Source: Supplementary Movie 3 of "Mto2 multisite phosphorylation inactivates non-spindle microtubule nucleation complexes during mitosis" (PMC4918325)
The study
Mto2 is part of the Mto1/2 complex, which binds the γ-tubulin complex and is needed for cytoplasmic microtubule nucleation in Schizosaccharomyces pombe. The authors mutate Mto2 phosphorylation sites to alanine, which cannot be phosphorylated, and test what this does in interphase and mitosis.

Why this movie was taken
To compare living mitotic cells carrying different Mto2 versions. Rows, top to bottom: wild-type Mto2-GFP, Mto2[17A]-GFP (17 sites mutated), Mto2[24A]-GFP (24 sites mutated). Columns: GFP (Mto2) and mCh-Atb2 (mCherry-tubulin, microtubules), both shown inverted so dark means signal, then the merge (Mto2 green, microtubules magenta). In the related figure, contrast in the single channels is the same for all cells, but the merges are adjusted cell by cell. Each frame is a maximum projection of 8 Z-sections 0.6 µm apart; one Z-series every 1.63 s, 31 frames, at 25 °C. No clock is printed. Scale bar presumably 5 µm, as in the related figure.

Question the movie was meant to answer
Where is each Mto2 version in mitotic cells, and do microtubules outside the spindle appear or change in any of them?

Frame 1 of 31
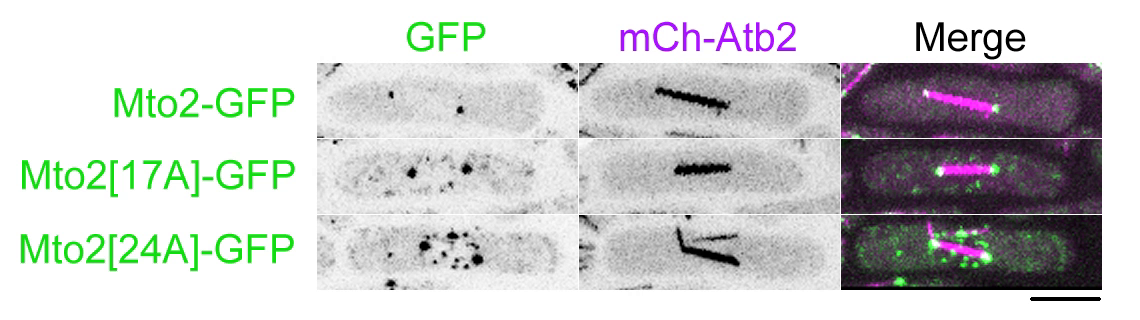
All three cells are in mitosis, each with a single bar-shaped tubulin spindle roughly 4–5 µm long if the scale bar is 5 µm, so probably before or near the start of anaphase elongation. In fission yeast the nuclear envelope stays closed and the spindle forms inside it between two spindle pole bodies. In interphase, Mto1/2 recruits and activates the γ-tubulin complex at the envelope, spindle pole bodies and existing microtubules, building the cytoplasmic array. That array is normally lost on entry into mitosis, and the alanine mutants ask whether Mto2 phosphorylation helps silence these sites.

Wild-type Mto2 is now confined to two small foci at the spindle poles, over a weak diffuse pool, with no clear cytoplasmic array. Mto2[17A] gathers more strongly at the poles and also forms faint cytoplasmic puncta, yet its only obvious microtubules are in the spindle. Mto2[24A] forms many bright puncta around the spindle, probably on the nuclear envelope, though a projection cannot prove it. Only this cell has conspicuous extra microtubules: one projects from a pole, and another lies beside the spindle with Mto2 puncta along it. That fits persistent nucleation outside the spindle, but one frame cannot tell new microtubules from interphase survivors.

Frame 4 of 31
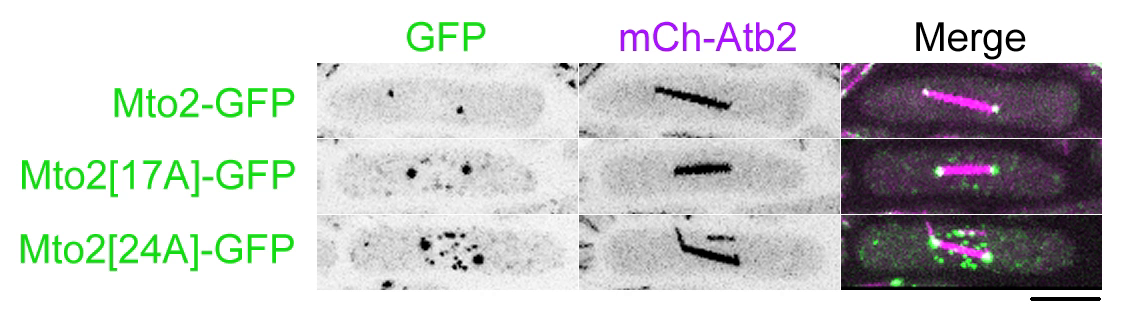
The extra microtubules in the Mto2[24A] cell are dynamic polymers. Over about 5 s, the one beside the spindle loses roughly 1 µm, mostly from the end nearer the pole that bears the projecting microtubule. That points to depolymerisation after catastrophe, but at over 10 µm/min it is faster than the 3–4 µm/min measured for plus ends in fission yeast anaphase spindles (PMC9018073), so tilting or a fading faint tip probably adds to it. Mto2[24A] puncta stay along the remaining segment, probably as attachment or nucleation sites that outlast the growth and shrinkage of any one microtubule. The polar microtubule persists at about the same length. No new microtubule has appeared, so nucleation itself is not yet shown.

Many Mto2[24A] puncta shift slightly but remain clustered around the spindle, as expected if they are tethered to the nuclear envelope. The fainter Mto2[17A] puncta come and go without visible microtubules. The wild-type cell keeps its two pole foci, and a very short tubulin spur beside one of them disappears, so a normal mitotic pole may also carry a brief microtubule. The spindles lengthen by less than 0.1 µm, too little in 5 s to place the cells before or within anaphase elongation.

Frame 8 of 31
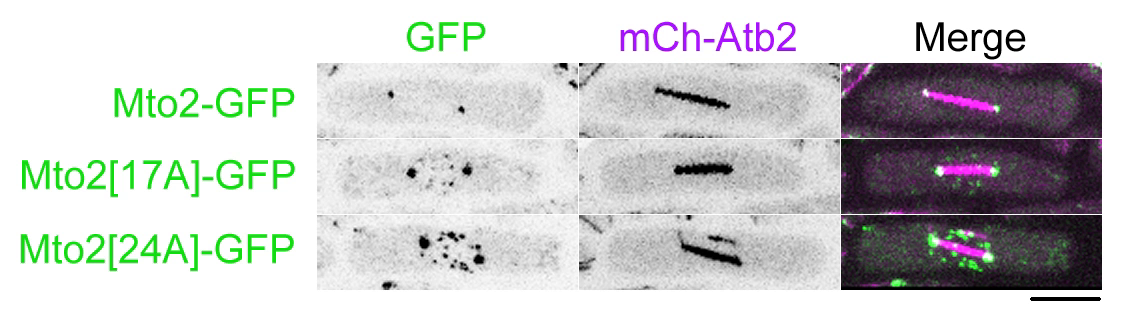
The Mto2[24A] cell is now losing its second extra microtubule, the one projecting from the spindle pole. It starts about 1.5 µm long, shortens mainly in the second half of this 6.5 s interval, and ends as a faint stub. Shrinkage from the outer end back toward the pole is what plus-end catastrophe would produce if the minus end is held there, though tilting or loss of one microtubule from a small bundle could also dim it. The Mto2[24A] focus at that pole stays strong, so Mto2 does not leave with the polymer, and the site could in principle nucleate again.

The microtubule beside the spindle has stopped its earlier net loss. It keeps roughly its length, tilts slightly, and still carries Mto2[24A] puncta, which may anchor or stabilise it. No new microtubule has clearly emerged, so nucleation remains unshown. Mto2[17A] puncta still flicker around its spindle without visible microtubules, and wild-type Mto2 remains at the poles. The Mto2[24A] poles are now nearly 0.2 µm farther apart than at the start and the others about 0.05–0.1 µm, so slow spindle elongation may be under way.

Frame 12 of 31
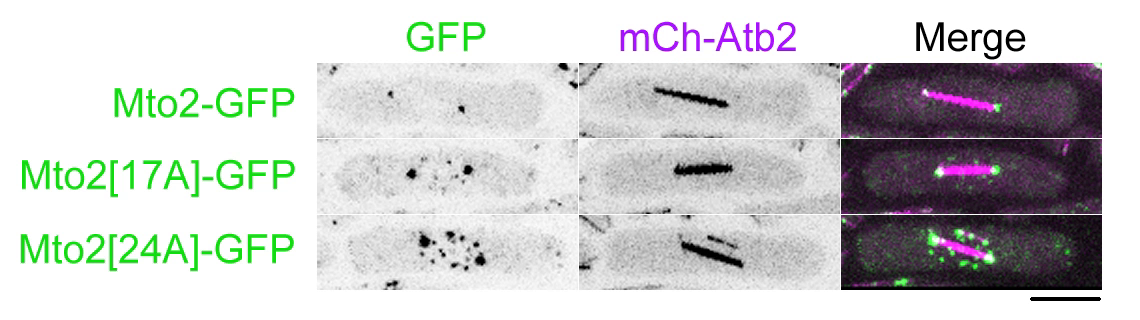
The Mto2[24A] cell keeps its extra microtubule beside the spindle, which now holds a nearly constant length of 2.2–2.4 µm while pivoting to lie more parallel to the spindle. As it turns, its formerly bare end meets an Mto2[24A] punctum near the opposite pole, so by the end Mto2 marks both ends and a point between. The punctum moves less than the microtubule tip does, so the polymer probably swung onto a site already on the envelope, although overlap in the projection could mimic contact. Such attachments might help hold it in place, but stable length alone does not show that Mto2 prevents shrinkage.

The polar microtubule remains a very short, faint stub with Mto2[24A] signal at its base and along it, and it does not clearly regrow. New nucleation is therefore still unproven. Wild-type Mto2 stays at the poles, and the weak Mto2[17A] puncta fluctuate without visible cytoplasmic microtubules. All three spindles are slowly lengthening: since the start the Mto2[24A] poles have moved apart by about 0.3 µm and the other two pairs by about 0.1 µm. In wild-type fission yeast, length changes little through metaphase and anaphase A (PMC6468777), so the cells may be entering anaphase B.

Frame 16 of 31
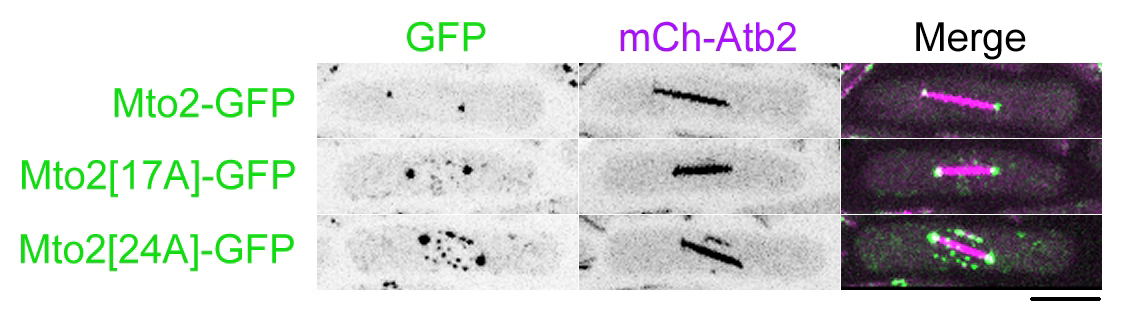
The Mto2[24A] cell now appears to start a new microtubule away from the spindle poles. On the side of the spindle opposite the existing extra microtubule, a tubulin spot rises from barely above background and is clear by the end of these 6.5 s. It lies within about 0.4 µm of an Mto2[24A] punctum, as expected if an Mto1/2 site on the probable envelope is nucleating. A short polymer turning in depth could also look like this, and one spot has not yet shown growth.

Mto2 on the older microtubule is being rearranged. Three main puncta stay spaced along it until, in the last 3 s, the outermost closes in on the middle one by roughly 0.4 µm while the microtubule tip retracts by a similar amount. The punctum may therefore travel with the shrinking end or slide along the polymer, which weakens my earlier idea of a fixed envelope site.

The stub at the pole fades out. Other Mto2[24A] puncta trace an oval with the poles at its ends, strengthening the case for the nuclear envelope, and most carry no visible microtubule. The Mto2[17A] cell shows a weak, intermittent tubulin spot beside its spindle, too faint to call. Wild-type Mto2 stays at the poles, and the spindles continue their slow elongation.

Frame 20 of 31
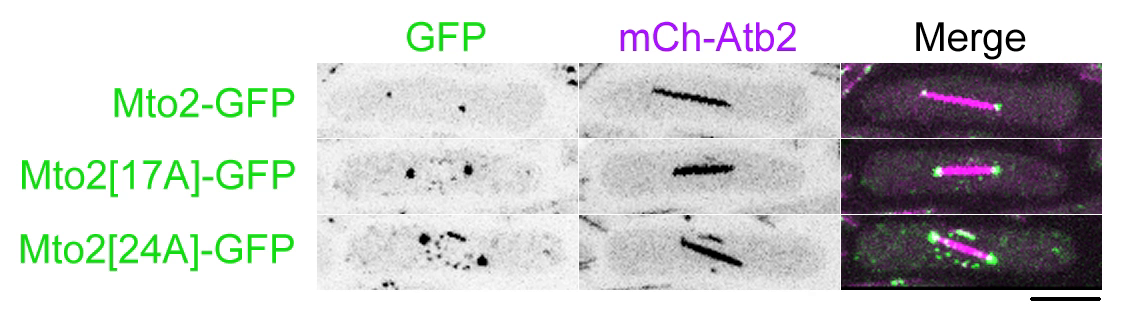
The Mto2[24A] cell is keeping and building its new extra-spindle microtubule. The tubulin spot that arose opposite the older microtubule persists at every time point, brightens, and spreads to about 0.4–0.5 µm, still at the limit of what can be told from a point. It stays just outside the row of Mto2[24A] puncta, within roughly half a micrometre of one. This is the best evidence so far for nucleation during mitosis, although the weak start hides whether it arose exactly at a punctum.

On the older microtubule, Mto2 gathers into one continuous stretch. The two outer puncta have merged within about 2 s, and by about 5 s the pair has joined the innermost one, while the outer limit of Mto2 moves inward by about 0.5 µm and the microtubule shortens to about 1.5 µm. Mto2 may be carried by the retracting end, or slide, perhaps pulled by a minus-end-directed motor; in interphase, Klp2 slides new microtubules toward the minus end of older ones (PMC2996303). At the last time point a faint tubulin tail extends toward the nearer pole.

The Mto2[17A] cell now shows a faint tubulin patch beside its spindle, probably a very short microtubule, without a consistent Mto2 punctum on it. Wild-type Mto2 stays at the poles. All three spindles keep lengthening.

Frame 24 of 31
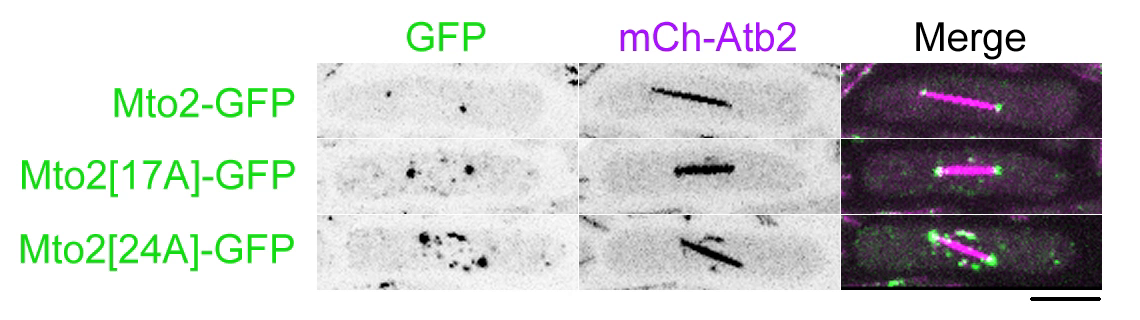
The wild-type cell now sends a thin, faint microtubule about 1 µm long from one spindle pole into the cytoplasm, seen at three of these four time points. In wild-type cells astral microtubules emerge in early anaphase B (PMC6468777), when Mto1/2 recruits γ-tubulin complexes to the cytoplasmic face of the poles (PMC3989768). The spindle has lengthened steadily to about 5.5 µm, so the stage fits. Phosphorylation, if it silences Mto2, need not silence the poles.

The Mto2[24A] cell keeps its new microtubule away from the poles, now brighter and about 0.5–0.6 µm long. An Mto2[24A] punctum moves onto it during the last 3 s, which ties the two more closely. Across the spindle, Mto2 on the older microtubule has stopped compacting and stays a stretch about 1.3 µm long, while a faint, beaded tubulin tail runs from it toward the spindle near one pole, as either regrowth or a second short polymer. Other Mto2[24A] puncta regroup or fade, so microtubule binding may hold Mto2 more firmly than the probable envelope sites do.

The Mto2[17A] cell keeps its faint tubulin patch, now with a weak Mto2 punctum beside it. This makes a short extra microtubule there more likely. All three spindles still lengthen.

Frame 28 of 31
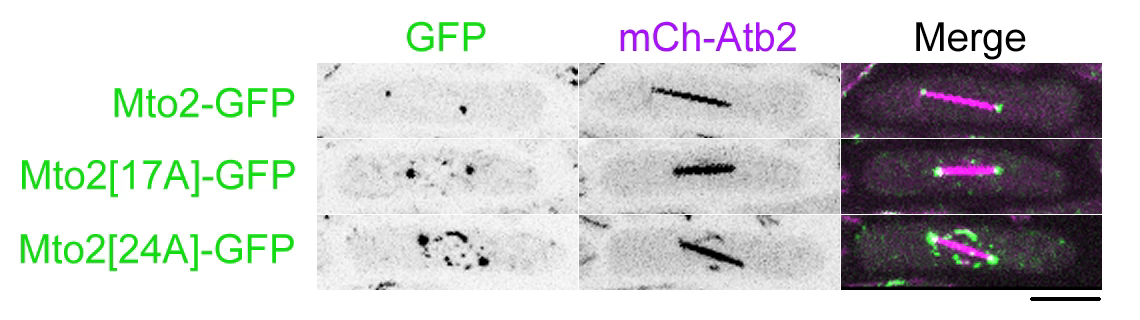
The Mto2[24A] cell extends its new microtubule on the far side of the spindle to about 0.7–0.9 µm, so the spot has become a short rod. An Mto2[24A] punctum sits on it at first and lies just beside it by the end, toward the spindle, as expected for a polymer growing near a site on the probable envelope. Its slow, steady gain favours growth over a microtubule simply tipping into view, though tilting may contribute.

Across the spindle, the merged Mto2 bends into an arc that follows the outline traced by the other puncta. The stretch is fairly straight at first, then picks up or lines up with a small punctum nearer one pole, breaks up slightly, and ends bowed outward at about 1.5 µm. The tubulin beneath it is a short segment plus a beaded tail toward that pole, meeting at an angle. A single microtubule this short is stiff, so two short polymers are more likely than one bent one.

The wild-type cell keeps its faint astral microtubule at one pole. The Mto2[17A] cell keeps a faint tubulin patch beside the spindle, now about 1 µm long and overlapping an Mto2 punctum by the end. All three spindles continue to lengthen.

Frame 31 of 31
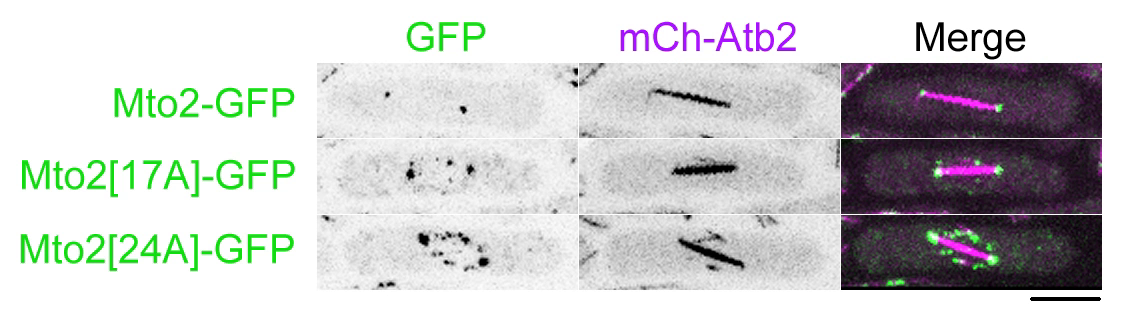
The Mto2[24A] cell disperses the merged stretch beside the spindle into four or five separate puncta. It thins after about 2 s, and by 5 s the puncta form a curved row reaching toward the nearer pole, over short, faint tubulin segments. Compaction was therefore reversible, as expected if small complexes cluster and separate along polymers or the probable envelope, though neighbouring puncta may have joined the row. On the other side of the spindle the new microtubule persists as a rod about 1 µm long with an Mto2[24A] punctum beside it.

The Mto2[17A] cell keeps one punctum between the poles, drifting about 0.4 µm toward one pole, and it lies on a faint tubulin patch about 1–1.5 µm long. Some Mto2[17A] sites may therefore also nucleate or hold short microtubules, more weakly than Mto2[24A]. The wild-type cell has only a faint astral microtubule at one pole and no Mto2 elsewhere.

Across these 49 s the spindles lengthened by about 0.5, 0.4 and 0.7 µm for wild type, Mto2[17A] and Mto2[24A], which fits early anaphase B. A new microtubule arose away from the poles in the Mto2[24A] cell, and probably a fainter one in the Mto2[17A] cell. This fits phosphorylation helping to silence sites away from the poles, with one cell per version.

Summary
In fission yeast, the Mto1/2 complex recruits and activates γ-tubulin complexes to build the interphase cytoplasmic array, which is normally lost in mitosis while the spindle forms inside the intact nucleus. All three cells hold spindles of about 4–5 µm that lengthen slowly over 49 s, by about 0.5 µm (wild type), 0.4 µm (Mto2[17A]) and 0.7 µm (Mto2[24A]), consistent with early anaphase B. Wild-type Mto2 stays at the two spindle poles. Mto2[17A] has stronger pole foci plus weak, fluctuating puncta. Mto2[24A] has strong pole foci and many puncta outlining what is probably the nuclear envelope.

The Mto2[24A] cell starts with two extra microtubules. The one beside the spindle shortens by roughly 1 µm by 5 s, holds 2–2.4 µm until about 23 s, then shortens to about 1.5 µm. The polar one is a stub by 11 s and gone by about 23 s. A new microtubule appears on the opposite side of the spindle at about 20–25 s and reaches about 1 µm. From about 23 to 31 s, Mto2 puncta along the older polymer merge, stay compact until about 44 s, then disperse by 49 s. The Mto2[17A] cell gains a faint tubulin patch beside its spindle from about 26 s, and the wild-type cell a faint astral microtubule at one pole from about 33 s.

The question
The movie answers the localization part clearly for these cells: wild-type Mto2 is at the poles, Mto2[17A] is at the poles with weak extra puncta, and Mto2[24A] is at the poles with many puncta around the spindle (frames 1, 16 and 31). Microtubules outside the spindle appear and change in all three cells, but differ in place and strength. In the Mto2[24A] cell older ones shorten, pivot and fade (frames 1–20) and a new one forms away from the poles (frames 13–31), close to Mto2 puncta. The Mto2[17A] cell probably makes one weak, short microtubule beside the spindle (frames 17–31), by the end overlapping an Mto2 punctum. The wild-type cell has only faint polar ones: a brief spur (frames 1–3) and an astral microtubule (frames 21–31), as normal cells make during anaphase (PMC3989768). The fit is with phosphorylation silencing sites away from the poles, and later work describes non-phosphorylatable Mto2 retaining cytoplasmic microtubules in mitosis (PMC10914512). With one cell per version, stage could contribute, and bleaching may hide faint polymers.

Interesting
First, Mto2[24A] puncta merge on a microtubule and later separate (frames 14–31). Motor-driven sliding, end retraction or reversible clustering could explain this; the tip retracts as the outer puncta close up, which favours retraction. I am fairly sure of the rearrangement but unsure of its cause. Fast volumetric imaging with and without Klp2 would test the motor idea.

Second, most Mto2[24A] puncta carry no visible microtubule, yet one new polymer arises within about 0.4 µm of one and grows at roughly 1.5–2 µm/min, close to the 1.6 µm/min of early-anaphase spindle microtubules (PMC9018073). Localization alone may therefore not suffice, perhaps because γ-tubulin complexes are absent or inactive at most sites, although very short polymers could be missed. Imaging Mto2 with a γ-tubulin complex marker, and following regrowth after cold or drug depolymerization in mitotically arrested cells, would test this.

Third, one wild-type pole looks richer in Mto2 than the other in nearly all frames, increasingly so later, yet the astral microtubule comes from the poorer pole (frames 21–31). Old versus new spindle pole bodies could explain the difference, but my confidence is low, since one cell and pole depth could too. Quantifying many cells with a pole-age marker would test it.

